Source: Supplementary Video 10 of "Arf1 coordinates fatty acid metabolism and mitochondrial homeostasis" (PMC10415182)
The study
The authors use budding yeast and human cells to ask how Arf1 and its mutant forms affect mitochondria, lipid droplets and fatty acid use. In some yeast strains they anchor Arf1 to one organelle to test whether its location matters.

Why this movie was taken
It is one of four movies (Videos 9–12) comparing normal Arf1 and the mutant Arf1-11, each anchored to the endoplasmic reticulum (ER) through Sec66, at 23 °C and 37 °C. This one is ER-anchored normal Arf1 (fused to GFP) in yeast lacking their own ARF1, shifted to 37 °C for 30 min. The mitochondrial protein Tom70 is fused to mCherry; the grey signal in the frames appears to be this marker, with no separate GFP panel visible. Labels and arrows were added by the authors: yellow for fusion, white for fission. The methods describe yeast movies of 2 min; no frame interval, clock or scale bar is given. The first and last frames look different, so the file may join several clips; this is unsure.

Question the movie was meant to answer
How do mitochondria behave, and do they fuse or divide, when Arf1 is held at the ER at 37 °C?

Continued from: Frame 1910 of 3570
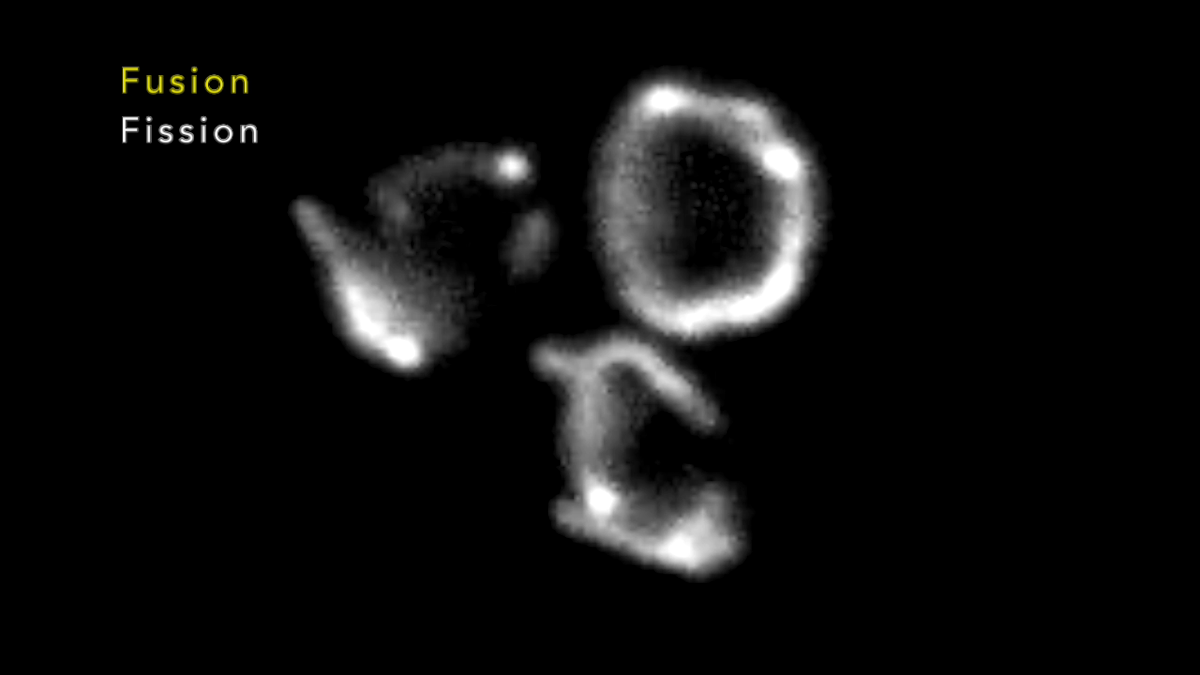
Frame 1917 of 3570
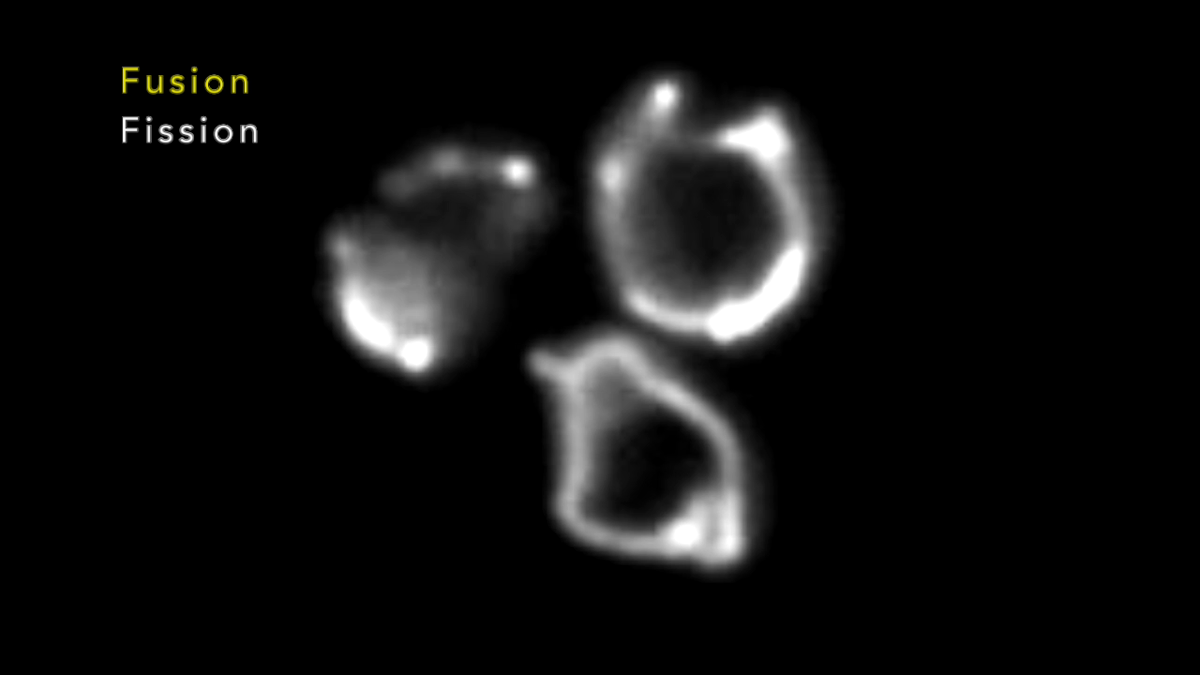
The ring has not healed. The second recording has almost certainly jumped back to its start, as the first one did. The divided ring is whole again, the neighbouring ring regains its two free ends, and the third network recovers its earlier form, all within a few frames. Fzo1-driven fusion might close one gap, but it would not reopen another in a different cell at the same moment. Tom70 also becomes brighter and much less noisy, which supports bleaching during the clip. The marked fission therefore still stands, with its gap lasting until the recording ended.

Having start and end side by side sharpens the open questions. The ring's basal corner begins as one smooth, unbroken bend, whereas it ended as a bright tip lying against a strand whose own end projected beyond it. That keeps a second, unmarked cut plausible, although a folded tubule could look the same. The neighbour's gap is clear at the start, so its later closure was a real approach, by fusion or by overlap.

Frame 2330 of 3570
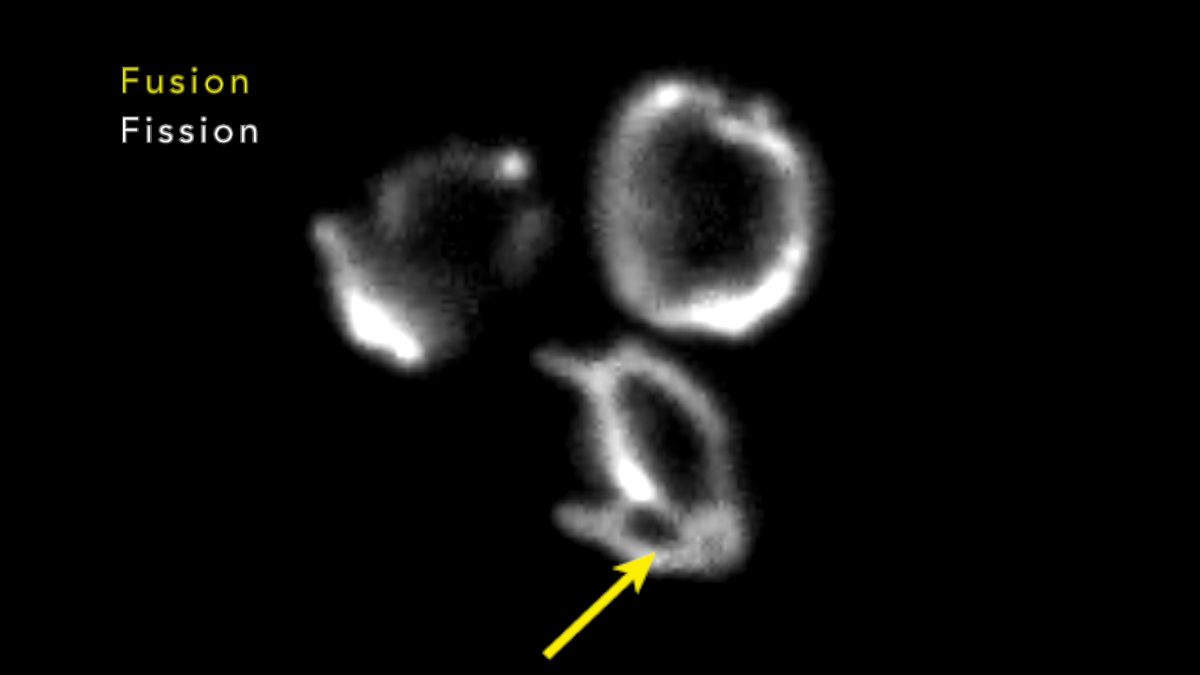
The replay brings out an event I overlooked on the first pass: a joining within one network, beside the ring's thick corner, where the authors now place a fusion arrow. The basal tubule's bright end and the outer corner begin already linked by a rim of Tom70 around a dim centre. The rim then thins into an open notch for a short time and closes again, as bright as before. Fzo1-driven joining fits, but two strands that were already touching, parted and met again would look the same.

The arrow's tip lies on the basal strand itself rather than at the notch, so I cannot be sure which contact the authors mean. Late in the interval the ring's far side swings abruptly inward and comes down close to that same stretch, which makes it a second candidate.

The basal strand stays attached at the corner through the end of the interval, even during that swing, which favours a real connection there. The swing itself adds evidence for the unmarked cut: the far basal bend sharpens into a kink, then the inward-swinging arm and basal strand show separate ends. Dnm1 scission there is plausible, though folding remains possible.

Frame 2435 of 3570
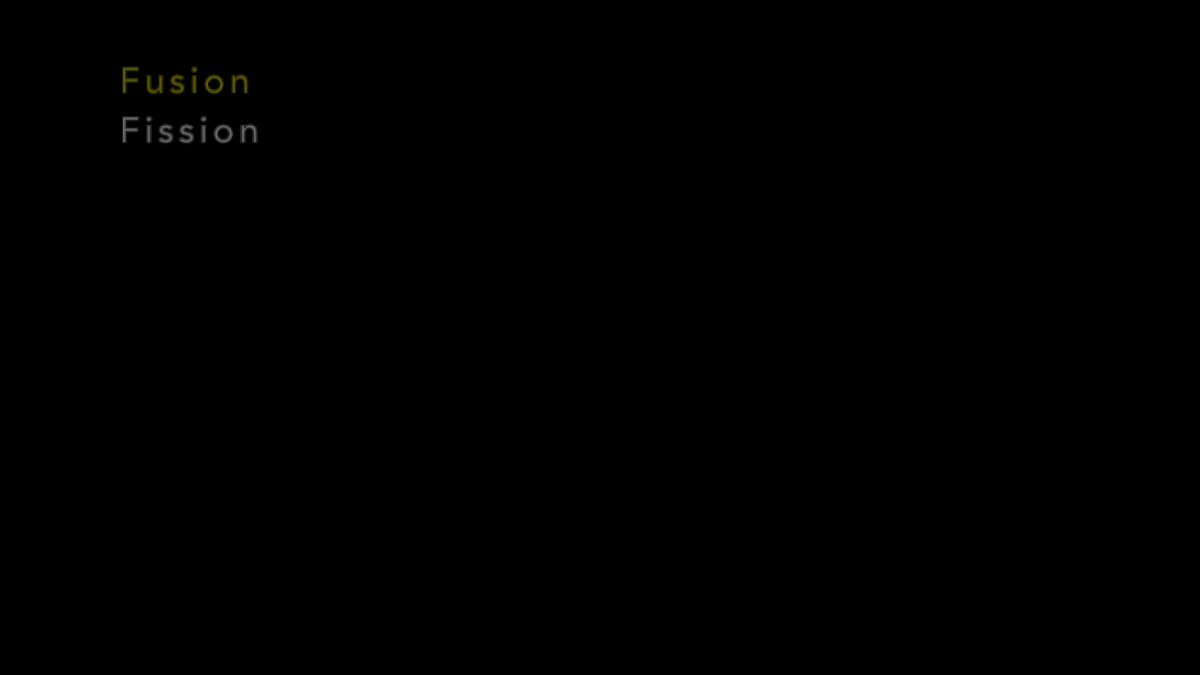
The replayed ring divides again at its marked site, where the outer tubule goes from thin but continuous to severed, the upper arm keeping a clear tip and the lower side a faint stump. This is the same probable Dnm1-driven cut, not a second one. The basal strand stays attached to the corner while the ring opens, so joining and dividing probably both occur in this network, but not at one spot: the cut lies roughly half the ring's width from the fusion arrow. The corner's dim centre fills in, so it gives little lasting support for a loop there.

The space between the inward-swung arm and the basal strand, just above the fusion arrow, also fills in. This could be the marked fusion itself, by Fzo1, or one strand settling over the other.

This pass weakens my case for an unmarked cut. As the inward-swinging arm returns, its bright tip tapers into a faint thread reaching the corner, and faint Tom70 remains above the basal strand afterwards. The ring may therefore have stayed joined by a thin strand, with the free-ended basal tubule lying beside it, although out-of-focus overlap could look similar.

The clip then ends, with the mitochondria disappearing as the labels fade.

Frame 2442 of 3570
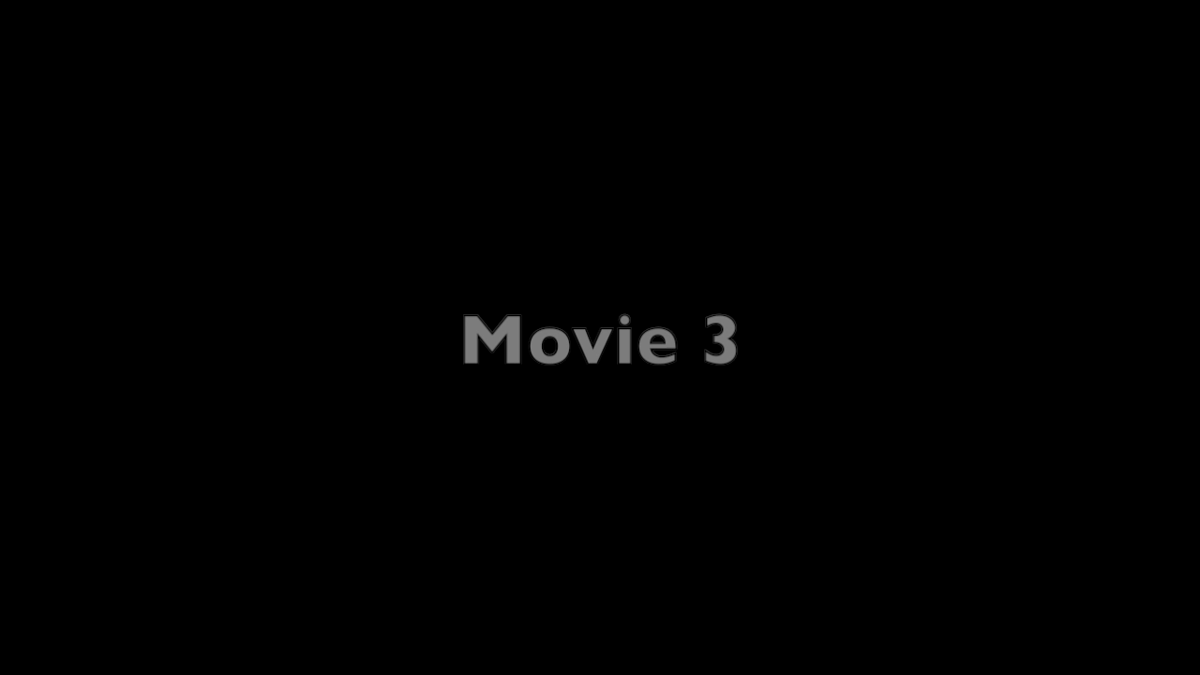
No mitochondria are in view: the authors' title "Movie 3" follows the blank, so the second recording is over and the next mitochondria will probably belong to other cells of the same strain at 37 °C. Their shapes cannot tell us what became of the divided ring or its fused corner.

Across two recordings, each shown twice, the authors have marked two fusions and one fission. With normal Arf1 held at the ER, mitochondria can therefore still join, probably through Fzo1, and divide, probably through Dnm1, and they kept long tubules while doing so. That fits a working balance between the two, but three chosen events cannot measure it. Nor can they show that ER-held Arf1 drives either process, since that needs the Arf1-11 and 23 °C movies. A third recording can test whether both activities recur in other cells.

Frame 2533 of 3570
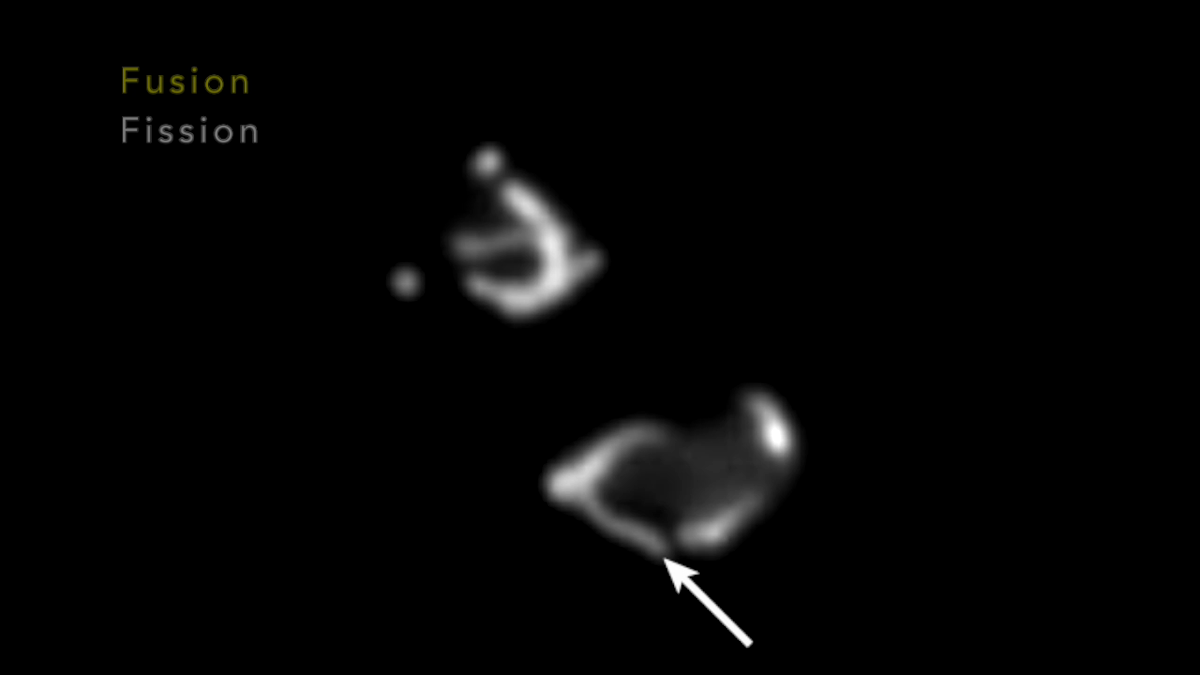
In this third recording, the mitochondria again form cortical tubules, but they look less continuous than in the second, in what are probably two cells. One network is a thick, curved tubule with side branches and two small round mitochondria nearby, one almost touching its tip. Dnm1-type division could have released these, but tubules passing vertically through the focal plane would also look round.

The other network outlines its cell as an incomplete ring: two arms meet at a bright vertex, and brighter segments on the far side are linked by dim Tom70. Its broad upper gap may be a real break or a tubule out of focus.

The authors' fission arrow points where a thin arm meets a thicker segment. Tom70 is already pinched to a faint notch there, so constriction may be advanced or the cut already made. Later frames must show the ends separating; as the clip opens, no division has been seen yet.

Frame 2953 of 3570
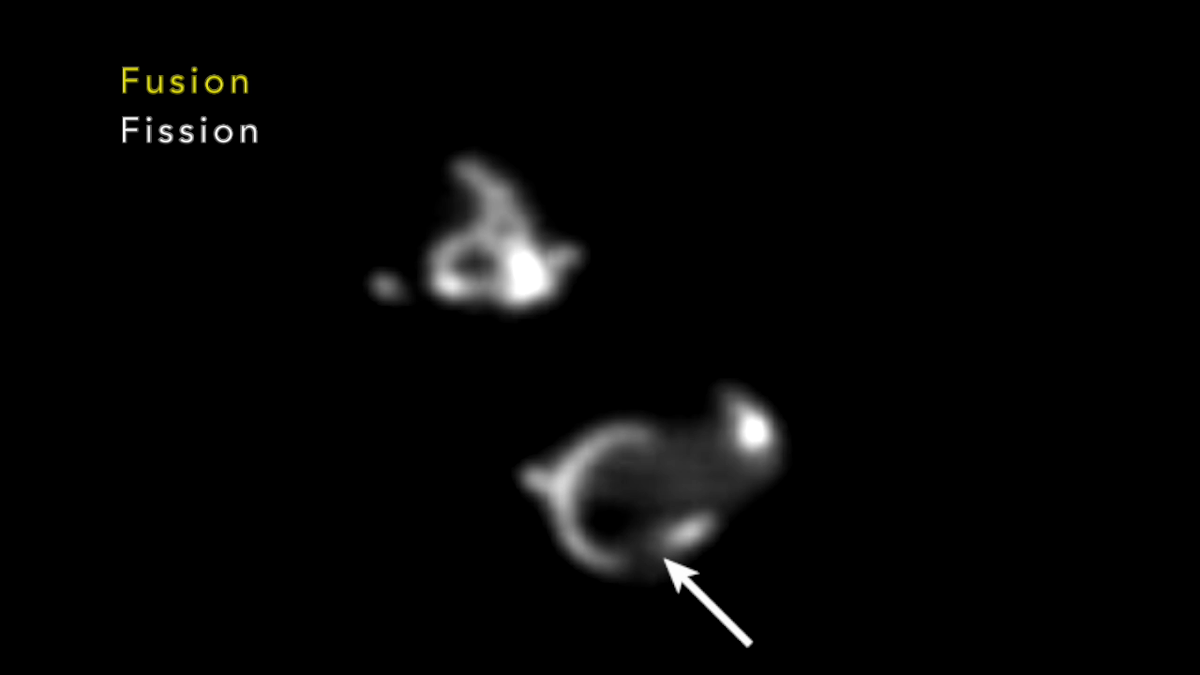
The incomplete ring divides at the marked site, most likely by Dnm1-driven scission. Tom70 first fills the notch, and the arm and thick segment form one unbroken, bending tubule. They then come apart: the arm gains its own tip, the ends briefly lie close again, and a dark gap opens as the arm curls back toward the cortex. The opening notch was nearly as faint as this later gap, so it may have been two ends that joined or overlapped before separating, or a narrow, tilted stretch. The segment beyond the cut shortens and stays apart, but may still continue out of focus.

In the neighbouring cell, the round mitochondrion by the tubule tip stretches, then appears joined to it. Fzo1-driven fusion is plausible, though no arrow marks it and overlap remains possible. The tips of two side branches meet and part more than once, closing into a loop at the end, which suggests contact or folding rather than fusion. The other round mitochondrion stays separate. Fission thus probably recurs in another recording with Arf1 held at the ER.

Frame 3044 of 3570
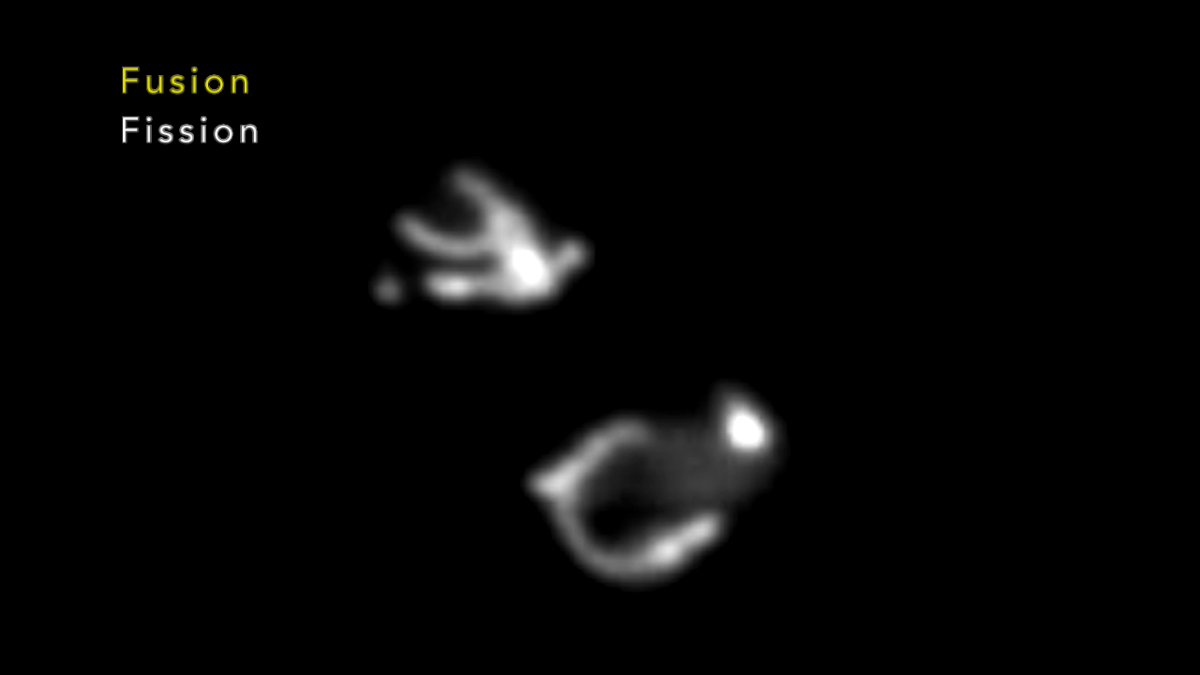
The divided ring appears to rejoin at the site marked for fission. The arm's free tip swings back to the separated segment and touches it, a faint notch reappears, and then Tom70 runs unbroken through the old gap until the interval ends. Fzo1-driven re-fusion would do this, because freshly cut ends stay close enough to tether again. The final bright patch at the junction, however, could also be two ends lying over one another, and the authors mark no fusion. The repeated closing and opening weakens my confidence in the cut, since a thin stretch moving in and out of focus would look similar.

In the neighbouring cell, the loop opens and its upper side swings away as a free branch, leaving two separate prongs. The loop was therefore probably formed by folding or contact rather than by a lasting fusion, although an unmarked fission could also have opened it. The small round mitochondrion remains separate beside the lower prong.

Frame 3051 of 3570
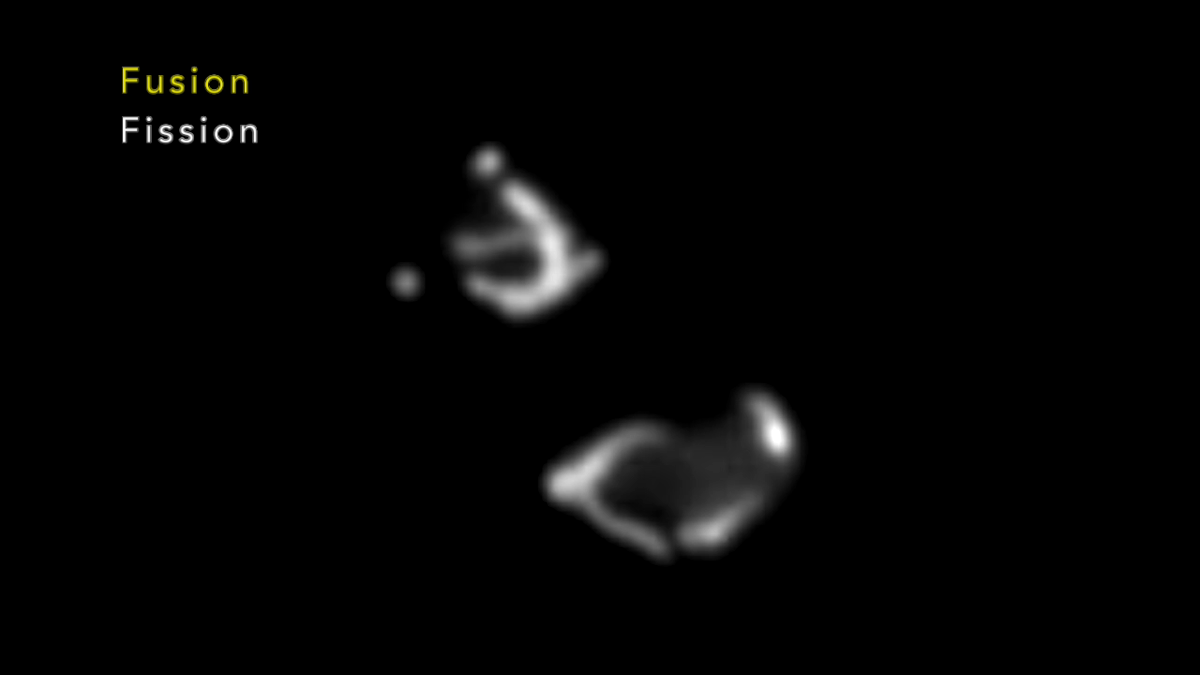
The mitochondria have not re-divided. The third recording has almost certainly jumped back to its start, as the first two did. Within about two frames, both cells' networks return together to their opening arrangement, so the reopened notch does not undo the apparent rejoining, which lasted until the clip ended.

Comparing start and end complicates the marked fission. The arm begins with a tapered tip set slightly off the thick segment's blunt end, with only a faint gap between them, yet Tom70 finishes unbroken there. The site may therefore have been two touching ends throughout, or a junction that fused, was cut by Dnm1 and fused again.

In the neighbouring cell, the round mitochondrion by the upper tubule tip is clearly separate at the start but no longer distinct at the end, while the other persists. That fits its joining the tubule, probably through Fzo1, although overlap or loss of focus could also hide it.

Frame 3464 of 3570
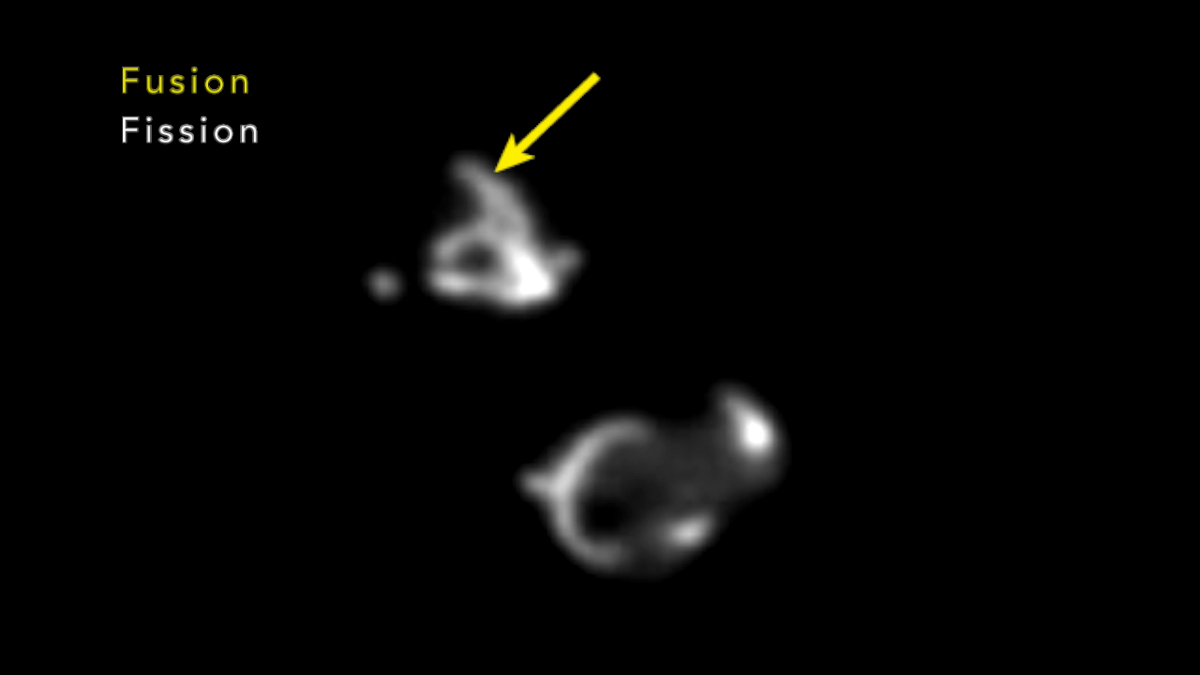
The small round mitochondrion joins the tip of its neighbouring tubule, most likely through Fzo1. This is the joining I called unmarked on the first pass; in the replay the authors place their fusion arrow on it. The round mitochondrion first elongates and dims while the tubule's tip draws back, so the gap persists for much of the interval. Tom70 then bridges it fairly abruptly, and the two straighten into one continuous tubule that moves together, which favours a real connection over overlap. The other round mitochondrion stays separate, and the two side branches fold into the loop that later reopens.

In the ring, the same marked fission repeats. Tom70 is continuous and kinks, then the arm's tip projects past the segment, and the two lie nearly side by side before parting. I see little progressive thinning, so ends that overlapped and slid apart remain as possible as a Dnm1 cut.

Across three recordings, the authors mark three fusions and two fissions, so both activities occur with Arf1 held at the ER at 37 °C.

